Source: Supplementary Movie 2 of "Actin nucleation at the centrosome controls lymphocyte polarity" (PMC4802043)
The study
The authors use a mouse B-lymphoma cell line (IIA1.6) to ask how proteins associated with the centrosome, in particular the actin-nucleating complex Arp2/3, bear on centrosome behaviour in resting cells and in cells stimulated through their antigen receptor.

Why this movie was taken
It is a live-imaging drug test in resting cells (not stimulated with antigen-coated beads). Cells co-express eGFP-Centrin1 (green, centrosome marker) and Utrophin-RFP (red, F-actin probe). Two panels, one cell each: left, treated with DMSO (solvent control); right, treated with CK666, an Arp2/3 inhibitor (25 µM). The treatment was added between -5 and 0 min. Spinning disk confocal, 37 °C, one stack every 5 min (1 µm z-steps); the focal plane of the centrosome is shown. The printed clock runs from -10 to 30 min over 9 frames. Scale bar 3 µm.

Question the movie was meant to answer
Does inhibiting Arp2/3 affect the F-actin at the centrosome of a resting B cell, compared with solvent alone, and if so how and when?

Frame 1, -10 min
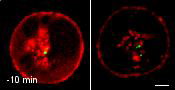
Before any treatment, both resting B cells hold F-actin in a thin cortex under the plasma membrane and in a cluster deep in the cytoplasm around the centrosome. Utrophin-RFP, which binds filamentous actin, marks both pools, and eGFP-Centrin1 marks the centrioles. In the cell that will receive DMSO, the central actin is a dense, patchy mass with the centrosome at its edge, facing a large actin-poor region that is probably the nucleus; diffuse Utrophin signal, either fine actin or unbound probe, fills the cytoplasm between mass and cortex. In the cell that will receive CK666 this haze is nearly absent, and actin forms discrete puncta and short strands around several Centrin1 spots: a close group and another about 2 µm away, perhaps separated centrioles or Centrin1-containing satellites.

Arp2/3 nucleates branches on existing filaments. Work in other cells shows that centrosomes can support Arp2/3-dependent actin assembly [PMC8047104], and in lymphocytes this actin has been proposed to tether the centrosome to the nucleus [PMC8873515]. Because filaments turn over, a pool that needs Arp2/3 should shrink once CK666 blocks new branching, whereas formin-built filaments could persist.

The cells differ at baseline in Utrophin signal, more than twofold around the centrosome, possibly through probe expression, so each is best compared with its own starting state. The central puncta could also include actin on nearby endosomes or Golgi, which this single plane cannot separate from centrosomal actin.

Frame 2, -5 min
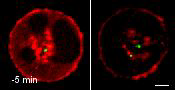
Neither cell has been treated yet, so this interval shows how much resting B cells remodel their actin unaided. In the future DMSO cell, the central F-actin stays abundant but rearranges into patches and arms that now flank the centrosome on several sides. The Centrin1 spot, at the edge of the mass five minutes ago, has barely moved, so it is mainly the actin around it that has changed, probably through filament turnover and the movement of actin-bearing organelles.

In the future CK666 cell, the puncta and strands redistribute into fewer, blurrier clusters around the main Centrin1 spot, which holds its place. A smaller Centrin1 spot now lies about 2.7 µm away beside an actin punctum; it may be a mobile centriole or satellite, or a different structure entering the plane. Cortical actin thins over much of the periphery but thickens into a crescent on one side. Since this precedes the drug, only a change that is sustained and exceeds this variation can be attributed to Arp2/3 inhibition.

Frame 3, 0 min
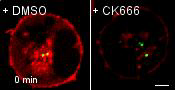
In the CK666 cell, F-actin has fallen in both pools within at most five minutes of drug addition. The signal around the Centrin1 spots drops to a little under half, and the cortex falls even further, to about a third, as the thick crescent vanishes and leaves a faint rim. The loss is therefore not yet selective for the centrosome. CK666 holds Arp2/3 inactive rather than cutting filaments, so a loss this early would mean that existing branches are disassembling without replacement. One time point cannot settle that: the cortex was already varying before the drug, and a focus shift could dim both pools, although the Centrin1 spots have not dimmed overall. The Centrin1 pattern also changes, with a close pair and a bright spot about 2.6 µm away on a different side, so the centrosome or cell may have turned.

The DMSO cell keeps dense actin around its centrosome and extends it toward the cortex, while a small protrusion appears at the surface. Solvent and handling therefore do not strip this pool. Its Centrin1 signal now resolves into two spots about 1 µm apart, probably the two centrioles.

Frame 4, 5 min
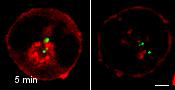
The two F-actin pools of the CK666 cell now begin to part ways. Its cortex recovers to a clearer rim with a few thicker patches, more than half its starting signal, so the deep cortical loss at 0 min was not sustained and may have been fluctuation or focus. The central pool stays at about 40% of its start: the puncta farther from the centrioles shrink, leaving mainly one compact cluster beside the outlying Centrin1 spot, which still sits about 2.4 µm from the main group. A central deficit beneath a recovering cortex argues against simple bleaching and suits a pool that needs continual Arp2/3 branching, while formins probably help sustain the cortex. The remaining cluster may be slower-turnover or Arp2/3-independent actin, or lie on an organelle.

The DMSO cell gathers its central actin into a dense, patchy ring around a close Centrin1 pair, and its surface protrusion is gone. Its cortex dims by about a third and the diffuse Utrophin signal clears from much of the cytoplasm, while the central signal changes little. A larger Centrin1 spot appears about 2.4 µm away at the ring's edge, perhaps a satellite or aggregate entering the plane. This resting cell thus rearranges its central actin and largely keeps it, even as Utrophin signal elsewhere falls.

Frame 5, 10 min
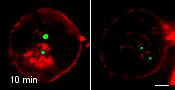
The CK666 cell keeps little F-actin around its centrosome, now about a third of its starting signal: the compact patch near the outlying Centrin1 spot breaks into small, faint puncta, while both Centrin1 groups remain visible, about 2.8 µm apart. This third successive sparse time point suggests that old branches around the centrosome are disassembling without Arp2/3 to replace them, though the centrioles stay. The cortex also fades to a thin, broken rim, so its recovery at 5 min did not hold; partial Arp2/3 dependence, focus or bleaching could all contribute. A neighbouring cell with strong Utrophin signal presses against one side, so bright signal there should not be counted as this cell's cortex.

The DMSO cell keeps its dense actin mass, reshaped from a ring into lobes around one Centrin1 spot. With the diffuse cytoplasmic signal faded, its actin-poor areas join into one broad region of about 65 µm², probably largely nucleus, which now confines the central actin to one side of the cell. A large Centrin1 spot lies about 3.5 µm from the small one, within or over this actin-poor region, so Centrin1 alone does not mark where actin collects; that spot may be an aggregate.

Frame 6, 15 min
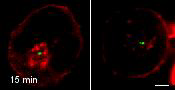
The CK666 cell keeps a sparse central F-actin pool 15 minutes after treatment, but it is not empty. A small cluster with a short strand lies about 1.8 µm from the Centrin1 pair. With Arp2/3 blocked, this is probably residual or formin-built actin, or actin on an organelle moving through the plane; incompletely inhibited Arp2/3 is also possible. The centrioles remain as a close pair almost bare of actin, while the second Centrin1 group is no longer visible and has probably left the plane. The cortex strengthens only on the side toward the neighbour and along one adjoining arc, where some signal may be the neighbour's glow; elsewhere it fades further.

The DMSO cell draws its actin lobes into a tighter, patchy mass enclosing the centrosome, and the area of dense actin shrinks from about 17 to 10 µm². Its cortex dims by more than half, its outline changes and the actin-poor region widens. Both pools can therefore lose signal without the drug, through remodelling, focus or bleaching, but the DMSO cell still encloses its centrosome in dense actin whereas the CK666 cell does not. Its large Centrin1 spot is gone from view, but the actin stays with the smaller one, which is probably the true centrosome.

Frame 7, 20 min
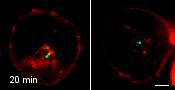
In the DMSO cell, the central F-actin loosens from a tight enclosure into a compact patch touching the centrosome, a short arm beyond it and a broad, more diffuse band spreading toward the nearby cortex. The pool looks dimmer than at 15 min, so solvent alone permits some fluctuation, but it remains extensive. Centrin1 now resolves into two adjoining spots about 0.8 µm apart, probably the centriole pair, displaced by nearly 2 µm as the cell rounds up. Either the centrosome or the whole cell interior could have moved, and the surrounding actin has reorganised with it.

In the CK666 cell, the residual cluster gives way to two faint puncta, each 2 to 2.5 µm from the centrioles, whose immediate surroundings stay almost bare. The cluster probably broke up or left the plane, with no sign that a centrosomal pool is being rebuilt. Its cortex meanwhile gains thicker patches away from the bright neighbour, so neighbour glow cannot explain them: some cortical actin can still assemble or redistribute with Arp2/3 inhibited.

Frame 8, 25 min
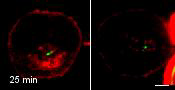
In the DMSO cell, the central F-actin condenses again, partly reversing the dip at 20 min. The diffuse band gathers into a bright crescent between the centrosome and the nearby cortex, and the cortex also strengthens into a more continuous rim. The brightening of both pools probably combines new assembly with a focus change. It shows that bleaching alone does not explain the dip at 20 min, but the central signal is still only about 60% of its starting level, so gradual bleaching beneath these fluctuations remains possible. Centrin1 stays within about 0.5 µm, now as a short streak at the crescent's inner edge.

The CK666 cell shows no comparable rebound 25 minutes after treatment and holds about a quarter of its original central signal. Faint actin puncta now lie about 1 to 1.5 µm from the main Centrin1 spot, closer than before, but they form no dense mass; they may be residual filaments or actin on organelles. That spot has shifted roughly 1.6 µm toward the neighbour, through centrosome movement or cell rotation. The cortical patches seen at 20 min have faded, leaving mainly one arc near the neighbour, so that cortical gain was transient.

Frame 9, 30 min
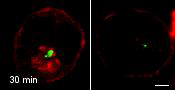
The CK666 cell ends almost without F-actin around its centrosome: the puncta that lay near the main Centrin1 spot at 25 min have faded to barely detectable specks, while that spot stays within about 0.3 µm. Its cortex persists as a thin rim at much the same signal as five minutes ago, so this last central loss is not simply whole-cell dimming. Part of that rim is now traceable on the side where the neighbour has partly withdrawn, so that stretch is the cell's own actin. Without new Arp2/3 branches, central filaments have probably disassembled and not been replaced, whereas some cortical actin can be sustained by formins.

The DMSO cell keeps substantial central actin, about half its starting signal, as its crescent separates into lobes and patches around the centrosome. A large Centrin1 spot now sits about 1.1 µm from a small one, perhaps the earlier aggregate returning to this plane.

Over 30 minutes, the treated cell's central signal is halved by 0 min, reaches about a third by 10 min and ends below a tenth, against about half in the DMSO cell. The cortex weakens to between a fifth and a third in both cells, so cortical fading is not specific to the drug but the near-complete central loss is confined to the CK666 cell, supporting an Arp2/3-dependent pool. With one dimmer treated cell and a single plane, bleaching, focus or a signal falling below the display floor may still exaggerate it.

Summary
Resting B cells maintain F-actin in a cortex under the membrane and in a cytoplasmic pool around the centrosome. Before treatment, Utrophin-RFP marks both pools in each cell, and both rearrange within five minutes, so the central pool is dynamic. In the DMSO cell, this pool changes from a patchy mass (0 min) to lobes (10 min), dims and spreads (20 min), partly recovers (25 min) and still surrounds the centrosome at 30 min with about half its starting signal. In the CK666 cell, central actin is already halved at 0 min, is down to about a third in faint puncta by 10 min, fluctuates without rebuilding at 15 to 25 min, and falls below a tenth at 30 min. Centrin1 remains visible, so centrioles persist without dense actin around them. The simplest mechanism is that branched filaments keep disassembling while CK666 prevents their replacement. The cortex fluctuates and fades to between a fifth and a third in both cells. What remains of it may be supported by formins, or by Arp2/3 that escapes the drug: CK666 does not block branching by complexes containing ArpC1B in vitro [PMC11316031], an isoform used in B cells [PMC8675194].

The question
Yes, in the treated cell: F-actin around the centrosome falls by 0 min, within five minutes of CK666 addition, is sparse by 10 min and nearly gone at 30 min, whereas the DMSO cell retains a substantial pool. The comparison of -10, 0, 10 and 30 min shows this best. The early fall alone is not selective, since the cortex drops even more at 0 min; the selective difference is the later central loss. An unstimulated cell in the study's Supplementary Movie 3 (beads without receptor ligand) also loses most cortical signal over 35 min while its central actin fluctuates without vanishing, so cortical fading needs no drug. The movie answers the question partly. It supports a central pool that needs Arp2/3, but there is one cell per condition, the treated cell starts dimmer and its faint signal may fall below the display floor, and the DMSO cell also fades. Bleaching, focus and neighbour glow limit measurement, and the plane cannot separate centrosomal from organelle actin. It does not show whether Arp2/3 acts at the centrosome itself.

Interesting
First, in the DMSO cell a large Centrin1 spot lies in an actin-poor region at 10 min while actin surrounds the smaller spot. Centrin1 alone may not recruit this actin, and the large spot may be an overexpression aggregate. I am moderately sure; pericentrin or γ-tubulin staining with endogenous centrin would test it.

Second, the CK666 cell shows two Centrin1 groups 2 to 3 µm apart through 10 min, but only one from 15 min. The other may have left the plane, or the groups may have come together as actin fell. Confidence is low, since separation predates the drug; full-stack tracking, with washout, would distinguish these.

Third, DMSO-cell actin always lies beside an actin-poor region, probably the nucleus, which grows from about 30 µm² before treatment to over 80 µm² at 30 min as diffuse Utrophin signal fades and separate dark areas merge. The nucleus may have turned into the plane, or dim cytoplasm may now look empty. The lasting contact could reflect nucleus-centrosome tethering or simply crowded organelles. I am unsure; a DNA dye with endosome and Golgi markers, then LINC-complex disruption, would test it.

